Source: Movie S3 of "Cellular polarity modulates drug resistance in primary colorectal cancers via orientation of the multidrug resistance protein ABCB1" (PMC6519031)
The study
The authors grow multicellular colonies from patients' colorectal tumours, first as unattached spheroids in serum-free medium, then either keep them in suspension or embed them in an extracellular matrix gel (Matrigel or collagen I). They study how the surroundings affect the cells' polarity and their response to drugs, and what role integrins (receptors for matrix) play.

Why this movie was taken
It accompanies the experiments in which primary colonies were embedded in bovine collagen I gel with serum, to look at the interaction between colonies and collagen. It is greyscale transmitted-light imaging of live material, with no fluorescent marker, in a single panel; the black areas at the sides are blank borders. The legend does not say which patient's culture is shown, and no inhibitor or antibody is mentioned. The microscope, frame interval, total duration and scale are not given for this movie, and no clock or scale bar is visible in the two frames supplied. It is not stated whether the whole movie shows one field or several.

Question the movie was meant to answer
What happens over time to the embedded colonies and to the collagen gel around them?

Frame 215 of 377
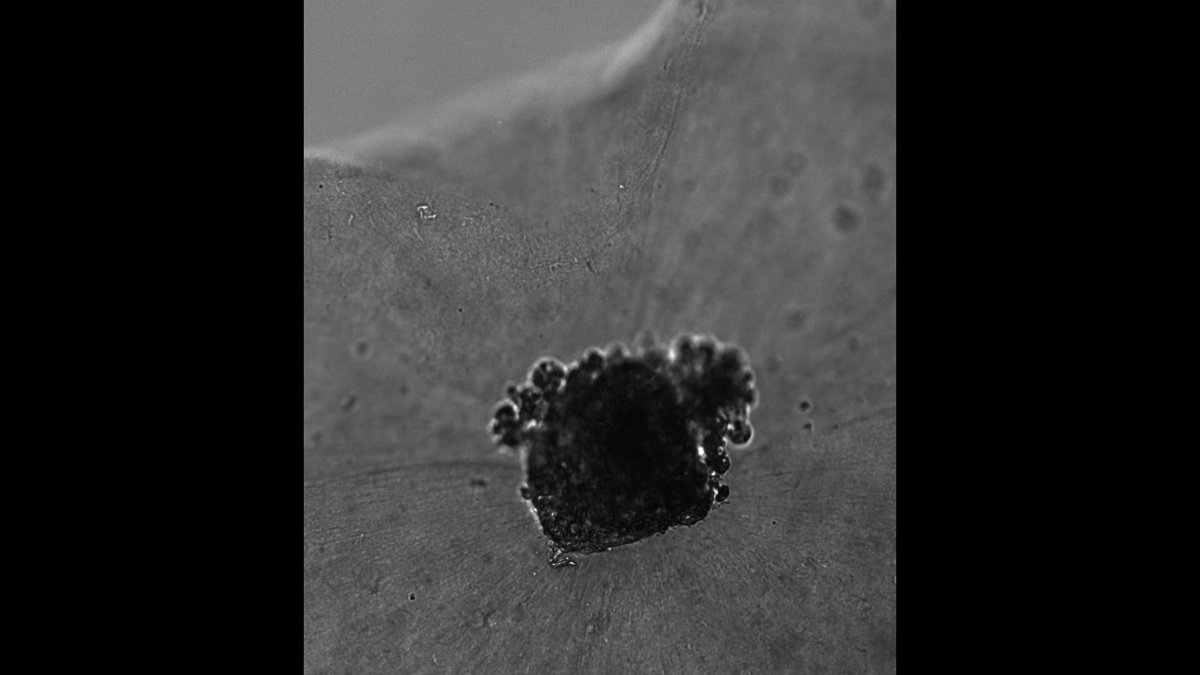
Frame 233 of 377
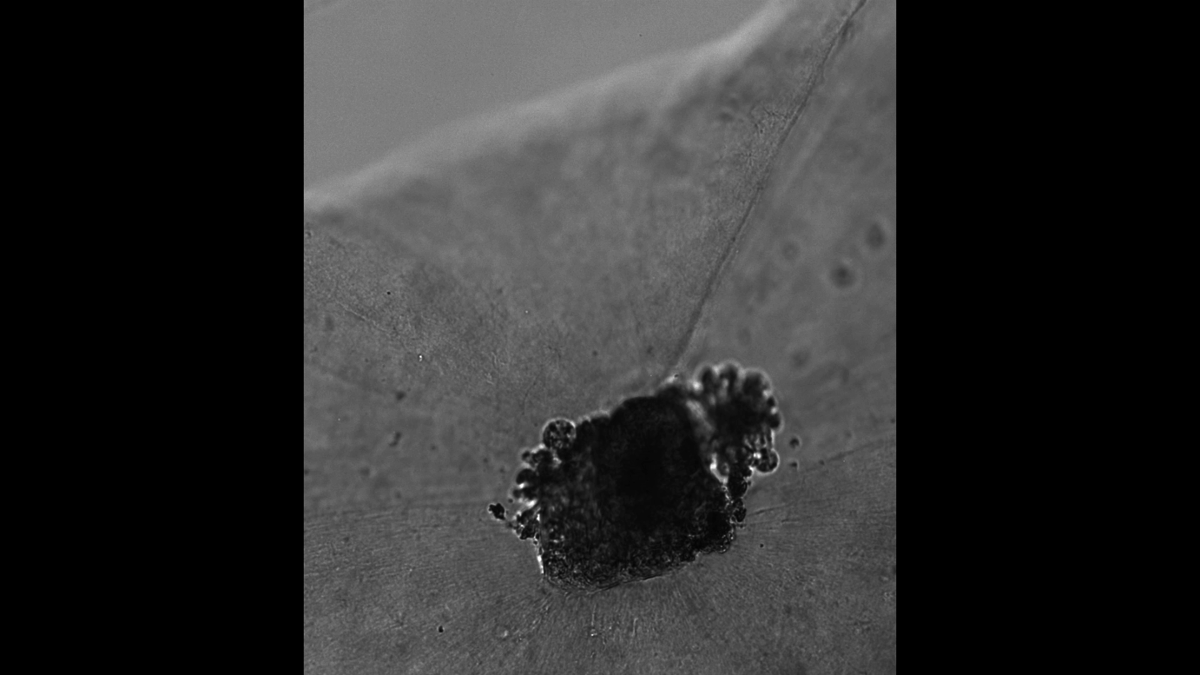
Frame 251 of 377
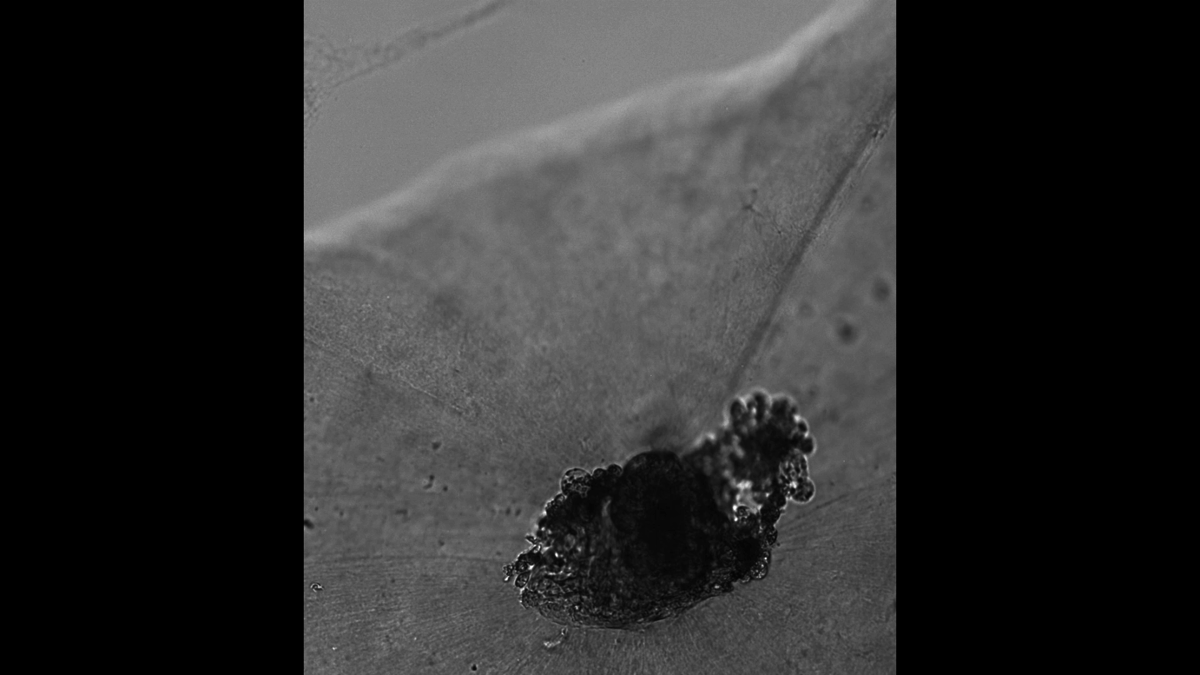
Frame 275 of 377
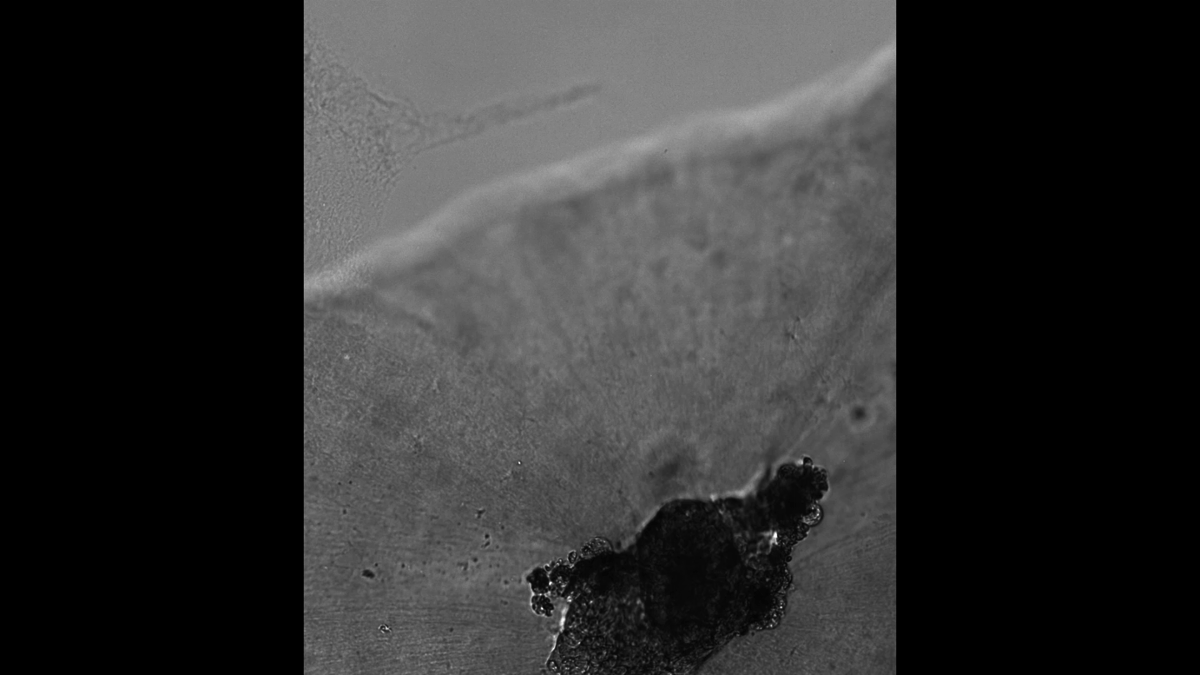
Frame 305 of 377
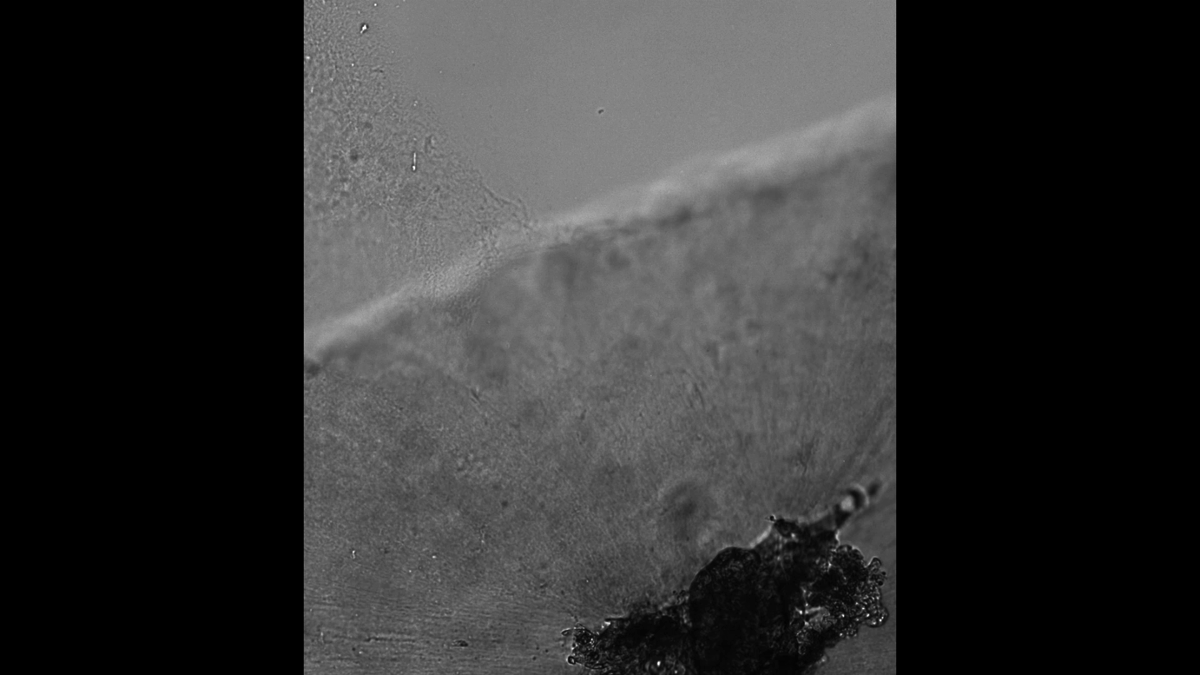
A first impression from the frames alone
The colony separates into a compact dark core and a spread, thinner apron. At frame 225 the main body is almost uniformly dark. By 247-258 an ovoid core about half as wide stands out, with a translucent cell layer spreading to one side. This resembles partial wetting, where cell-matrix adhesion locally beats tissue cohesion, but it is strikingly one-sided. It also follows the crease reaching the colony, so asymmetric load could thin the tissue on one side. Other readings are a collapsing cavity or a tilt exposing a lobe previously hidden behind the core. The smooth dome persists while the apron spreads, suggesting two mechanical regions.

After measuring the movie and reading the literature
Half a tumour colony thins, half stays compact
In one filmed bowel-tumour colony pulling in its collagen gel, the lower left becomes a paler, thinner-looking sheet while the upper right stays a compact egg-shaped body; whether cells crawl out or are stretched out is not settled.

No depth imaging, cell tracking or second colony is available, so the cause cannot be tested; everything below rests on one colony in one brightfield movie.

The colony starts as a smooth bilobed epithelial body with a columnar rim (f6-66). By f252-270 an ovoid with the same palisade rim sits beside a translucent cobbled sheet at its lower left. The reader's description is right in substance. The sheet transmits three to five times more light than the core and lies where there was gel at f222. The core does not condense: its dark area shows no progressive fall at three thresholds.

Several measurements limit the reader's story. The change starts early: the dark core narrows between f150 and f204 and the left shoulder pales by f174-192, before the crease arrives at about f215-228. The growth is one-sided only in the lower half. There, the core-to-left-edge distance rises from about 115 to about 170 px while the right stays near 90-99; above core height it is the right that grows and the left that shrinks, so the whole colony elongates obliquely. The left edge itself does not move in the image; the core and right edge move away from it. And part of the sudden appearance of the core is focus or depth, because its texture halves by f144 and returns by f258.

Three causes remain. In active wetting, cells adhering to collagen spread while a cohesive lobe resists. The early onset supports this, as does gel beside the left edge moving inward in 20 of 20 steps, which rules against that gel dragging the sheet out. But the gel was already moving past the edge before any widening, so that flow does not show that cells advance. In stretch by load, a held left margin and a rightward-moving core thin the tissue between them; the stationary edge supports this, while the early onset and the weak motion of gel on the right speak against it. Out-of-plane tilt probably contributes and cannot be measured. I put real tissue deformation at 75%, with wetting (45%) ahead of stretch (30%), and tilt as main cause at 20%.

The paper uses the movie only for gel contraction. The figures captioned as collagen experiments show no apron that I could recognise. Tumour aggregates that contract collagen, and aggregates that wet it, are known. What is left as new is a single example of an intact lobe beside a thinned one in a primary colorectal colony.

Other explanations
1. Stretch by one-sided load, crease or tether (about 30%). For: the left edge is stationary while core and right edge move right over f222-270; the upper-right cluster moves out; fast widening (f228-258) follows crease contact. Against: core narrowing and paling precede contact; left gel moves inward in 20 of 20 steps; right gel moves little (between -4 and +13 px per step over f222-270), so no strong rightward pull is seen in the gel beside the lower right edge. No force was measured.
2. Tilt or roll exposing a lobe behind the core (about 20% as main cause, and a likely contributor). For: the dome is hidden at about f211-230 and reappears; focus changes. Against: in-plane rigid motion fits the markers badly and tissue texture changes. Out-of-plane rotation cannot be tested in this movie.
3. Cavity collapse (about 3%). No bright lumen before the change; the core centre stays dark.
4. Focus alone (about 2%). Does not explain tissue filling former gel.

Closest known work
Nearest: PMC11078555 (opened, passages). Breast spheroids and patient tumour explants on collagen I contract the gel; MDA-MB-436 aggregates spread on it as a wetting monolayer. Same: contraction plus collective spreading from a compact body. Differs: breast and cervix, placed on top of the gel; the passages read do not describe one lobe staying intact beside a one-sided sheet.
PMC12442610 (opened, passages): DCIS spheroids on coated glass show cap, foot and precursor film, and wet collagen I. Same cap-and-film shape; differs in flat substrate and cell line.
PMC11908352 (opened, passages): active wetting in MCF10 DCIS spheroids; same framework, different tissue.
PMC4791242 (abstract only): fibrosarcoma spheroids contract collagen before invading.
Left as new: one example of lobe-by-lobe behaviour in an embedded primary colorectal colony. Searches found none, but cover only open-access titles and abstracts.

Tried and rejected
My first argument, that gel flowing toward the left edge shows an actively advancing front, was weakened by a check: the same flow past the edge occurred before widening. A simple silhouette threshold leaked into shadowed gel after about f240 and was replaced; the stricter mask carries a halo, so its mean transmittance was not used. Gel tracking in a check picked up colony beads and was replaced by forward-backward checked tracks. Long single-patch gel tracks fell to scores near 0.3 and were dropped. Dome-edge gradient was spoiled after f216. A check ran out of memory. Rigid in-plane motion was fitted and fits poorly.

